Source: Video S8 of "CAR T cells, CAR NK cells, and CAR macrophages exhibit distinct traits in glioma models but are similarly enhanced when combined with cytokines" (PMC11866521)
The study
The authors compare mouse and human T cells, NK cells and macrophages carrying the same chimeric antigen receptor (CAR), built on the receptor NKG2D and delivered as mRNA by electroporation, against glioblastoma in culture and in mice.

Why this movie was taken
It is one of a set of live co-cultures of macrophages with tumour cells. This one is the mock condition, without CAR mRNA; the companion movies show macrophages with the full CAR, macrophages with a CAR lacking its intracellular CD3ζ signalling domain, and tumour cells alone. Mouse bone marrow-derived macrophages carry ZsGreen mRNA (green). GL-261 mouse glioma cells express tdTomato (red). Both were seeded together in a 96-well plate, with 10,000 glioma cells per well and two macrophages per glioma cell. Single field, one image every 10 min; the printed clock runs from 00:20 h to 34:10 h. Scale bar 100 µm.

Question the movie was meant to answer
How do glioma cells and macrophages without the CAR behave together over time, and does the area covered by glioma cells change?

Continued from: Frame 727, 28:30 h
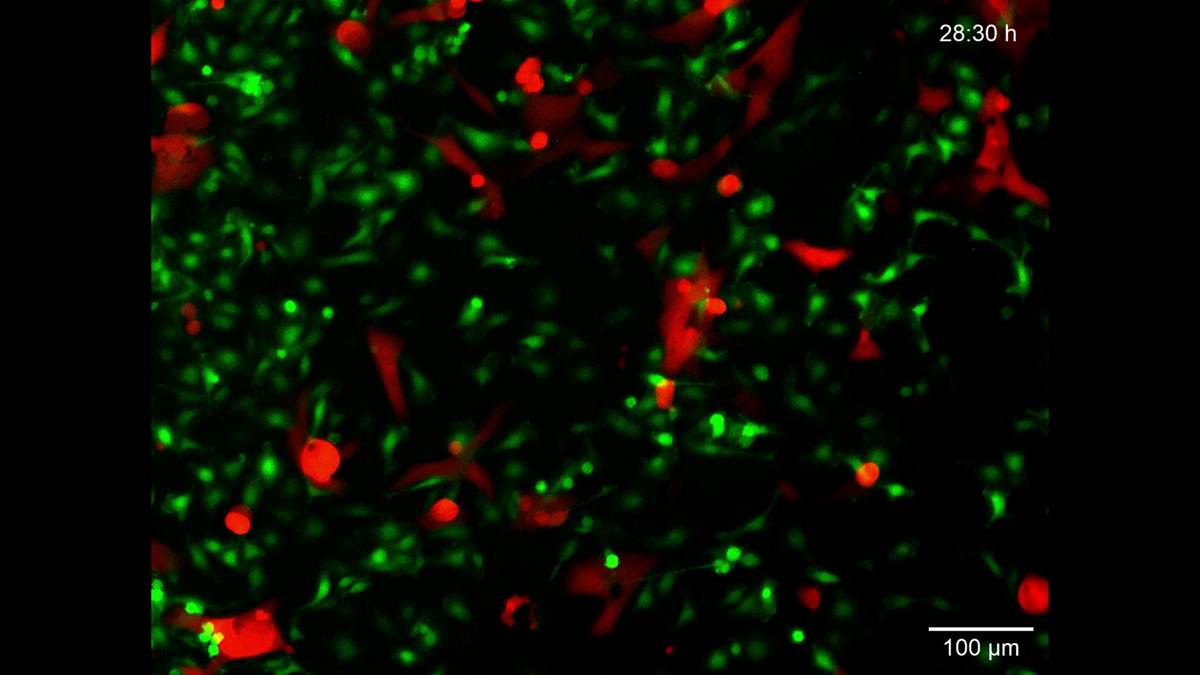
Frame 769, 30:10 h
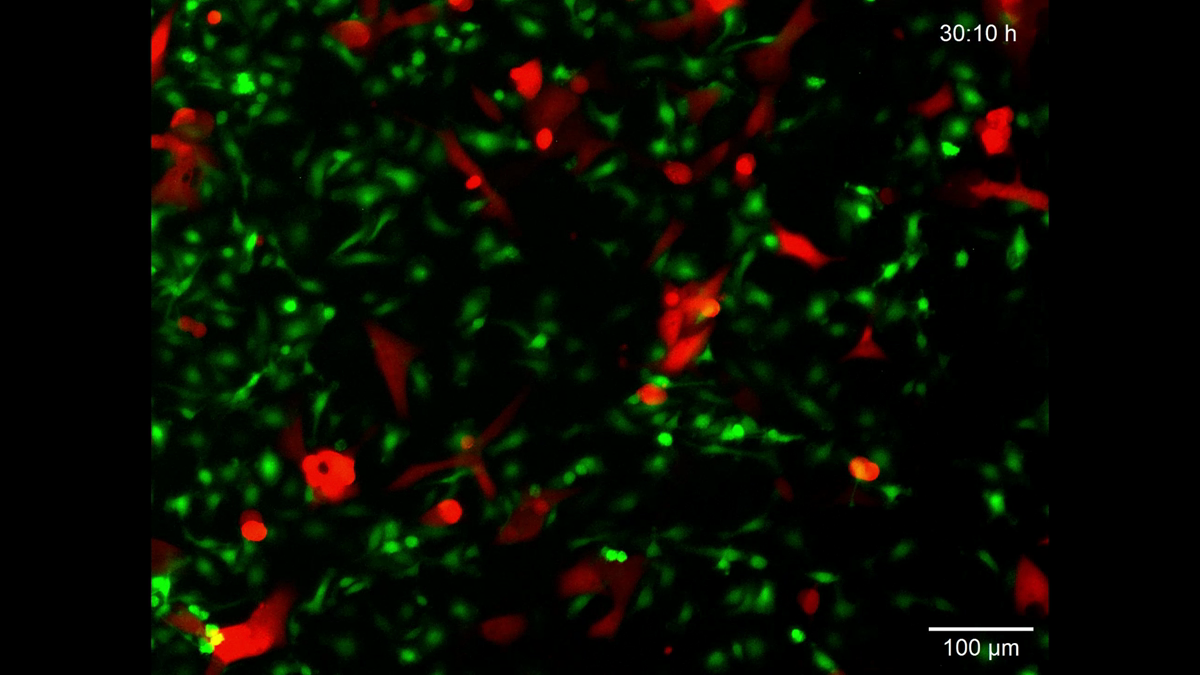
The glioma cells are recovering from states that looked terminal, and their area rises to about 8.3% of the field, three times the starting value. At the lower margin, the ragged ring draws into a compact body by 29:20 h, then flattens into a smooth, dim oval by 30:10 h. Apoptosis is therefore unlikely; strong blebbing or a failed mitosis followed by re-anchoring fits better. The mottled group also spreads into a wedge, restoring the case that it is viable, and a round cell at the right margin flattens.

Left of centre, the smooth sphere becomes lobed from about 29:00 h and shows a dark space clearly by 29:50 h, while its flattened neighbour remains separate, which argues against fusion. At the upper right, the branched sheet narrows, then separates between 29:50 and 30:10 h into a rounded, lobed mass and a flat spindle, as if actomyosin tension broke their link.

Next to that sheet, a spindle-shaped macrophage pulls in its processes and condenses into a bright, compact body by 30:10 h, through detachment or early death. Macrophages still clear no spread cell. Two round glioma cells, on the central clump and lower right of it, show ZsGreen overlap while persisting, so contact, nibbling and stacking remain possible.

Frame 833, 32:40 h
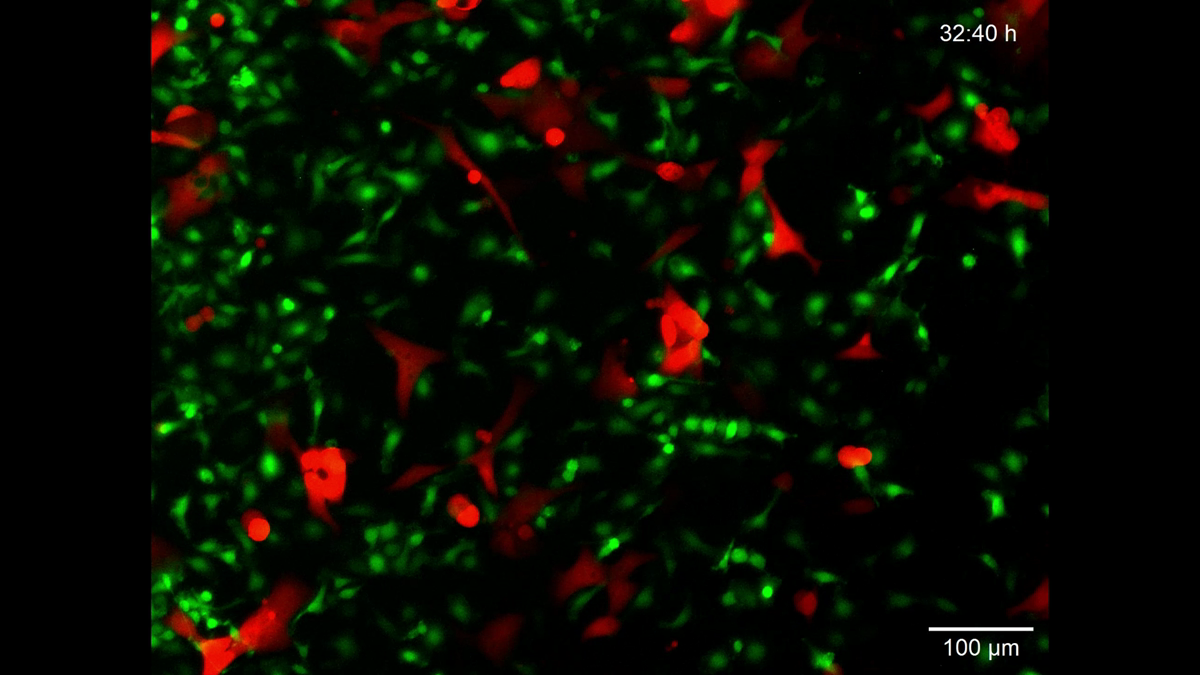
The glioma cells are re-anchoring and linking up again, and several that looked held by macrophages prove viable. Below the central clump, the round cell that long carried a ZsGreen cap loosens from about 30:50 h and is a flat wedge beside the clump by 32:40 h, so the contact was not progressive engulfment. The overlaps on the lower-right pair, the central clump and the lower-left mass also fade, leaving tdTomato-bright cells, which favours macrophages stacking and moving off.

Upper right of the clump, a round glioma cell elongates by 30:40 h and joins a sheet above it, while the spindle below extends an arm toward it by 32:40 h. The clump itself retracts its pointed top after 32:10 h, probably through actomyosin tension. Left of centre, the three-armed group separates. Nearby a round cell becomes two-lobed by 31:00 h as the flattened cell beneath it rounds up, so this is not a division.

The condensed macrophage at the upper right becomes lobed at 31:00 to 31:10 h and loses nearly all its ZsGreen by 31:20 h, leaving specks against a neighbouring macrophage, as in apoptosis ending in rupture. Macrophages below the clump line up in a row by 31:50 h where an earlier row formed at about 25:10 to 27:10 h, perhaps along a local surface cue. Glioma area shows no clear net gain.

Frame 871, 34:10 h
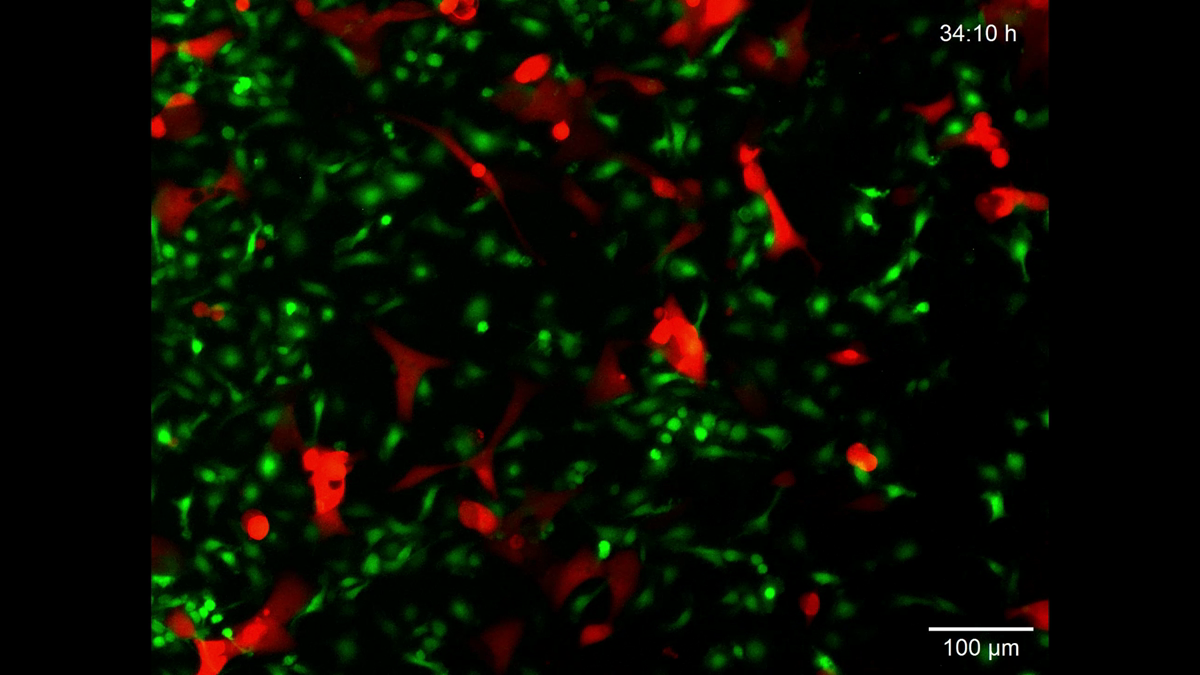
The glioma cells end the movie still rebalancing adhesion against contraction, with no clear net gain in area over this interval. Right of the central clump, the top of the linked chain rounds up by 32:50 h and is irregular by 34:10 h, while the small triangular cell withdraws its upper arm and becomes a spindle. The right-margin sheet shortens into a lobed mass, probably through actomyosin tension, and the rounded cells above it string out. Left of centre, the three-armed cell rejoins its neighbour, and the round pair below flattens.

Beside that three-armed cell lies the best candidate for macrophage uptake. A small round glioma body that had stayed bright next to a macrophage is two-lobed at 32:40 h, overlaps ZsGreen at 32:50 h, turns dim and mottled by 33:10 h at the macrophage's edge and is a few specks by 34:10 h. Death followed by uptake fits this order, but killing by the macrophage is not shown. The macrophage row breaks up from about 33:20 h into scattered round cells.

Since seeding, glioma area has grown from about 2.7 to 7.9% of the field, by flattening and probably some division. These CAR-less macrophages touched glioma cells constantly but cleared no spread cell that I could see.

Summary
GL-261 glioma cells balance adhesion to the plastic and to each other against what is probably actomyosin contraction, while macrophages crawl among them and probe. At 00:20 h the glioma cells are mostly round, singly or in small clumps. Macrophages attach first: many elongate by 01:20 h and most by 05:10 h, and their number changes little. Glioma clumps begin flattening at about 04:00–05:00 h. Individual cells then spread, round up, separate and rejoin, but the sum is a steady rise: glioma cells cover about 2.7% of the field at the start, 4.4% at 10:40 h, hold near 4.5% to 17:00 h, then climb to 7.2% at 25:30 h and about 8% from 30 h. Only 25:30–26:30 h shows a clear dip. Several round cells split within ten minutes into two bodies of about half the volume, so division is probable, although the halves often rejoin. At least six macrophages condense, bleb and abruptly lose ZsGreen, so some die. Macrophages touch glioma cells throughout, yet I saw no spread cell cleared. Possible uptake is limited to small round bodies, best seen in one that fades between 32:50 and 34:10 h.

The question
Without the CAR, macrophages and glioma cells coexist in repeated contact, and the area covered by glioma cells roughly triples in 34 h. Flattening clearly contributes; division probably does; cells also enter and leave the field. By the same measure, the companion tumour-only field also grew about threefold, the field with the CAR lacking CD3ζ about 2.5-fold and the full-CAR field about 2.3-fold. So these mock macrophages show no obvious restraint of glioma spreading. Each is a single field with different starting cover and display scaling, so small differences, including any CAR or CD3ζ effect, need replicate wells.

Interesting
1. Glioma cells recover from death-like shapes. At the lower margin, a cell rounds for an hour, is a ragged ring at 28:30 h, compact by 29:20 h and flat by 30:10 h. Others round up, cleave and rejoin (16:20–16:50 h; 20:10–21:00 h). Blebbing or failed cytokinesis could explain this, so rounding alone may overstate killing. I am moderately sure. A nuclear histone label would show whether rejoined cells have two nuclei; caspase-3/7 and membrane-integrity dyes would identify real deaths, such as the cell that loses its tdTomato between 09:50 and 10:00 h.

2. Some rounded glioma cells are hollow yet later flatten. One above the central clump holds a smaller bright body in its space from 20:40 h until it flattens after 24:20 h, as in entosis, where inner cells can survive and escape (PMC10907354). Hollow cells also occur in the tumour-only companion, so macrophages are not needed. A macropinocytic vacuole or overlying cell remains possible. Two-colour glioma mixtures, dextran and confocal sections would tell.

3. ZsGreen overlap often disappears from intact glioma cells, as with the capped cell below the central clump that flattens by 32:40 h. Stacking is likely; nibbling (trogocytosis) is unproven. Confocal z-stacks, pH-sensitive glioma labels and flow cytometry for tumour membrane on macrophages would test it. CD47 blockade alone raised glioma phagocytosis only modestly in other work (PMC7083893), so it should be paired with a pro-phagocytic stress.

